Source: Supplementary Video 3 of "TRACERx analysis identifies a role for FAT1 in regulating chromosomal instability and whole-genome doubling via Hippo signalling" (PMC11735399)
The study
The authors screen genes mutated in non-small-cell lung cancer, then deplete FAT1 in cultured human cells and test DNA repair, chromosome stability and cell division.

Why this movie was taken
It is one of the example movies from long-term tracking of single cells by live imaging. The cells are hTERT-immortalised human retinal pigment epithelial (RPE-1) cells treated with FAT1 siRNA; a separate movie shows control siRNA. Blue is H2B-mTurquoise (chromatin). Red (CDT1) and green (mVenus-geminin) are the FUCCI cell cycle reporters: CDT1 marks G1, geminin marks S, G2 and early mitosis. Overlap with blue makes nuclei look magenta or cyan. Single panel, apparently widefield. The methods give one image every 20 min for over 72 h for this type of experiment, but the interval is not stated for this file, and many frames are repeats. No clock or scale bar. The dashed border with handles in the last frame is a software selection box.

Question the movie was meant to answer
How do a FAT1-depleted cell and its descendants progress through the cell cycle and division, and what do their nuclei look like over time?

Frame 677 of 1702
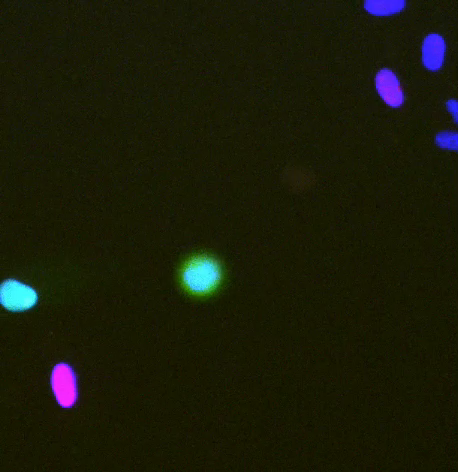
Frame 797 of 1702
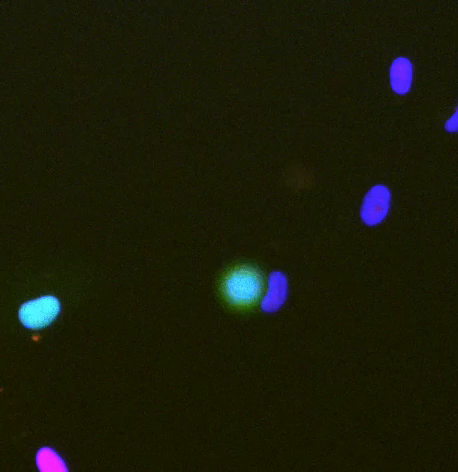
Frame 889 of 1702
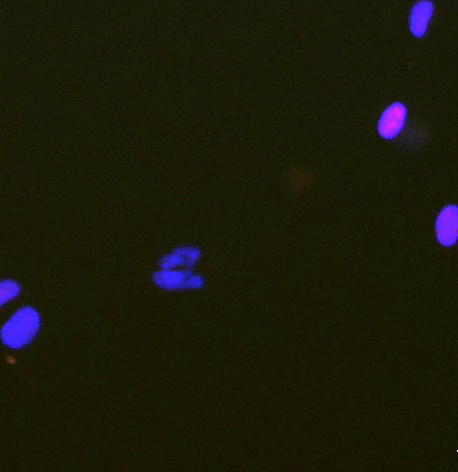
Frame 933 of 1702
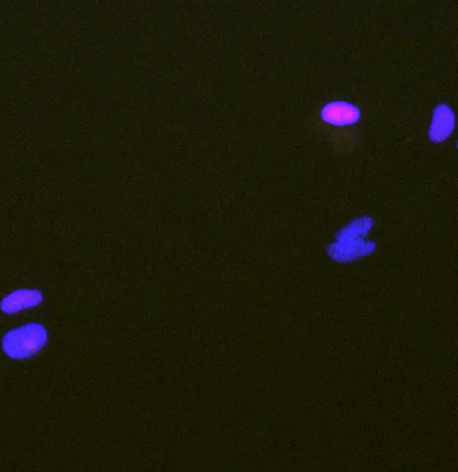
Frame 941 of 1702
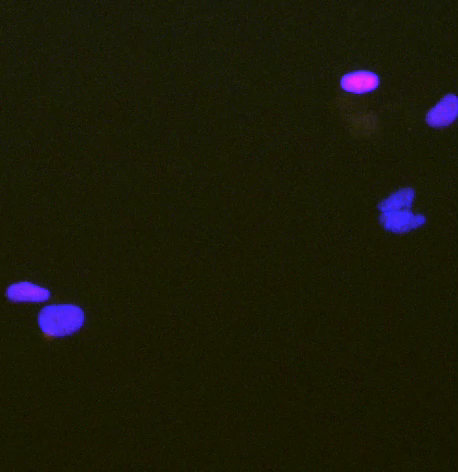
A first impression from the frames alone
Slow geminin loss without mitosis, leaving one large nucleus that then gains CDT1. Seen: the nucleus is strongly geminin-positive at 677-797, about half lost at 832, and negative at 878. It never rounds up or splits, and it stays single and larger than most G1 nuclei nearby. CDT1 rises modestly by 1016-1017. The loss takes about ten images, against about one image in its sibling. Established: RPE-1 cells with damaged DNA can activate APC/C-Cdh1 through p53 and p21 and leave G2 for a tetraploid G1-like state. Inference: this cell skipped mitosis. If so, FAT1-depleted lineages could become tetraploid by two routes, and counting failed mitoses alone would miss this one. Identity after about 508 is fairly good because the cell only hovers at the edge. The earlier link to the notched sister is weaker.

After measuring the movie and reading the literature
A cell skips division and becomes G1-like
One FAT1-depleted cell slowly lost its pre-division marker without dividing and became a single large G1-like nucleus; the source paper already counts this event, finds it no more frequent after FAT1 depletion, and a control cell does the same.

What could not be tested comes first: DNA content (H2B is clipped), p53, p21, Cdh1 and DNA damage. The one available test of a FAT1 effect, control cells, went against it.

The observation itself holds, for one cell. At the left edge of Supplementary Video 3 a nucleus stays geminin-positive to about frame 796, then fades: 155, 129, 103, 78, 56, 39, 25, 17 in successive images. It is single and smooth throughout, with no condensation, rounding or split. An ordinary mitosis here clears geminin in one to two images. H2B brightness is steady and green is unclipped from 805, so bleaching, focus and saturation do not explain the decay. The nucleus enlarges (about 760 to 1,400 pixels), and CDT1 rises 2.3-fold, though far below CDT1-bright neighbours.

Identity was the main weakness, since the cell is out of frame at about 593-649. An orange speck is with it before and after, and geminin is higher on return. The older link to the notched daughter is weaker, crossing an absence at about 199-286.

The best explanation is mitotic bypass, passage from G2 to a G1-like state. Its p53/p21 mechanism is inferred from other papers, and tetraploidy is likely but unmeasured.

The wider suggestion, a second FAT1-dependent route overlooked by counting failed mitoses, is not supported. Fig. 6c draws this fate and plots about 8% in both control and FAT1 siRNA cells; Supplementary Fig. 8 shows an example. Extended Data Fig. 8c goes further: in FAT1-depleted cells, the next mitosis is bypassed in 7% after nuclear deformation and 6% after a normal division, whereas failed cytokinesis rises from 10% to 20%. Extended Data Fig. 7d finds no change in low cyclin B1 G2 cells. The control movie contains a matching cell: green falls from 154 to 28 over nine images without division, and it later becomes CDT1-bright. Slow geminin loss in bypass is published in U2OS and RPE-1; here, at nominally 2-3 h, it is at the fast end.

What is left is one uncertain pair: apparent sisters with misshapen nuclei, one skipping mitosis, the other failing cytokinesis after a long rounded phase. Both fates are already counted, so coincidence is plausible. Scoring both sisters after deformed and normal divisions would decide. The event is real, ordinary and already reported.

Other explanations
(a) Cell swap or unseen division at the edge, about 4%. For: out of frame for 6-7 images, often cut by the edge. Against: same speck on both sides of the gap, geminin higher on return, and the loss itself occurs in view.

(b) Focus, bleaching or saturation artefact, about 1%. Against: H2B flat, neighbouring rounded cell still green at 805-823, decay in the unclipped range.

(c) Rapid mitosis between images, about 1%. Against: mitoses here leave two masses or a misshapen nucleus, and this decay spans 7-8 images.

(d) Dying cell or reporter loss, about 2%. Against: the nucleus grows, the cell moves, CDT1 rises.

(e) FAT1-specific or deformation-driven bypass: a claim about cause, not excluded for one cell but not favoured. Fig. 6c: no difference between siRNAs. Extended Data Fig. 8c: bypass after a deformed first mitosis 7%, after a normal one 6%.

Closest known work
Nearest: PMC11735399 (source; opened). Same event, cell line and reporters, counted in control and FAT1 siRNA and after nuclear deformation. Differs only in not pointing out this individual cell. Nothing about the event class is left as new.

PMC7619399 (Zeng/Diffley, Cell; opened): Fucci(CA)/H2B reporters; bypass defined as geminin loss without an H2B spike; t1/2 254 +/- 97 min versus 64 min in mitosis, range about 2-8 h, in U2OS. Differs: cyclin E driven.

PMC12316910 (EMBO J 2025; opened): hTERT-RPE1 FUCCI; G2 damage or Nutlin gives p21-dependent collapse to tetraploid G1; geminin loss over 4 h versus within 30 min in mitosis. Differs: exogenous trigger.

PMC12871375 (bioRxiv 2026; opened): two routes to WGD, p21-high G2 exit versus mitotic entry and slippage. Differs: drug-treated breast cancer cells; no sister pairs in the passages read.

PMC5418196, PMC6156224, PMC5007458 (titles and abstract openings only): damaged G2 cells withdraw permanently from the cycle.

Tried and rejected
Integrated H2B as DNA content: rejected, 25-40% of nuclear pixels clipped and mean pinned near 208.

Automatic speck detection: missed most images, and hits at 820-829 lie near the 60 px search limit; identity rests on visual inspection.

Automatic bypass count in the control movie: tracks too short for a rate. Of 3 hits, 2 shrink at the drop as mitoses do; 1 was confirmed unsplit by eye and by measurement.

Automatic target tracking after about 860 dropped edge frames; the unfiltered table was used.

Withdrawn from my first draft: the statement that bypass rates after an aberrant division were not plotted. Extended Data Fig. 8c plots them.

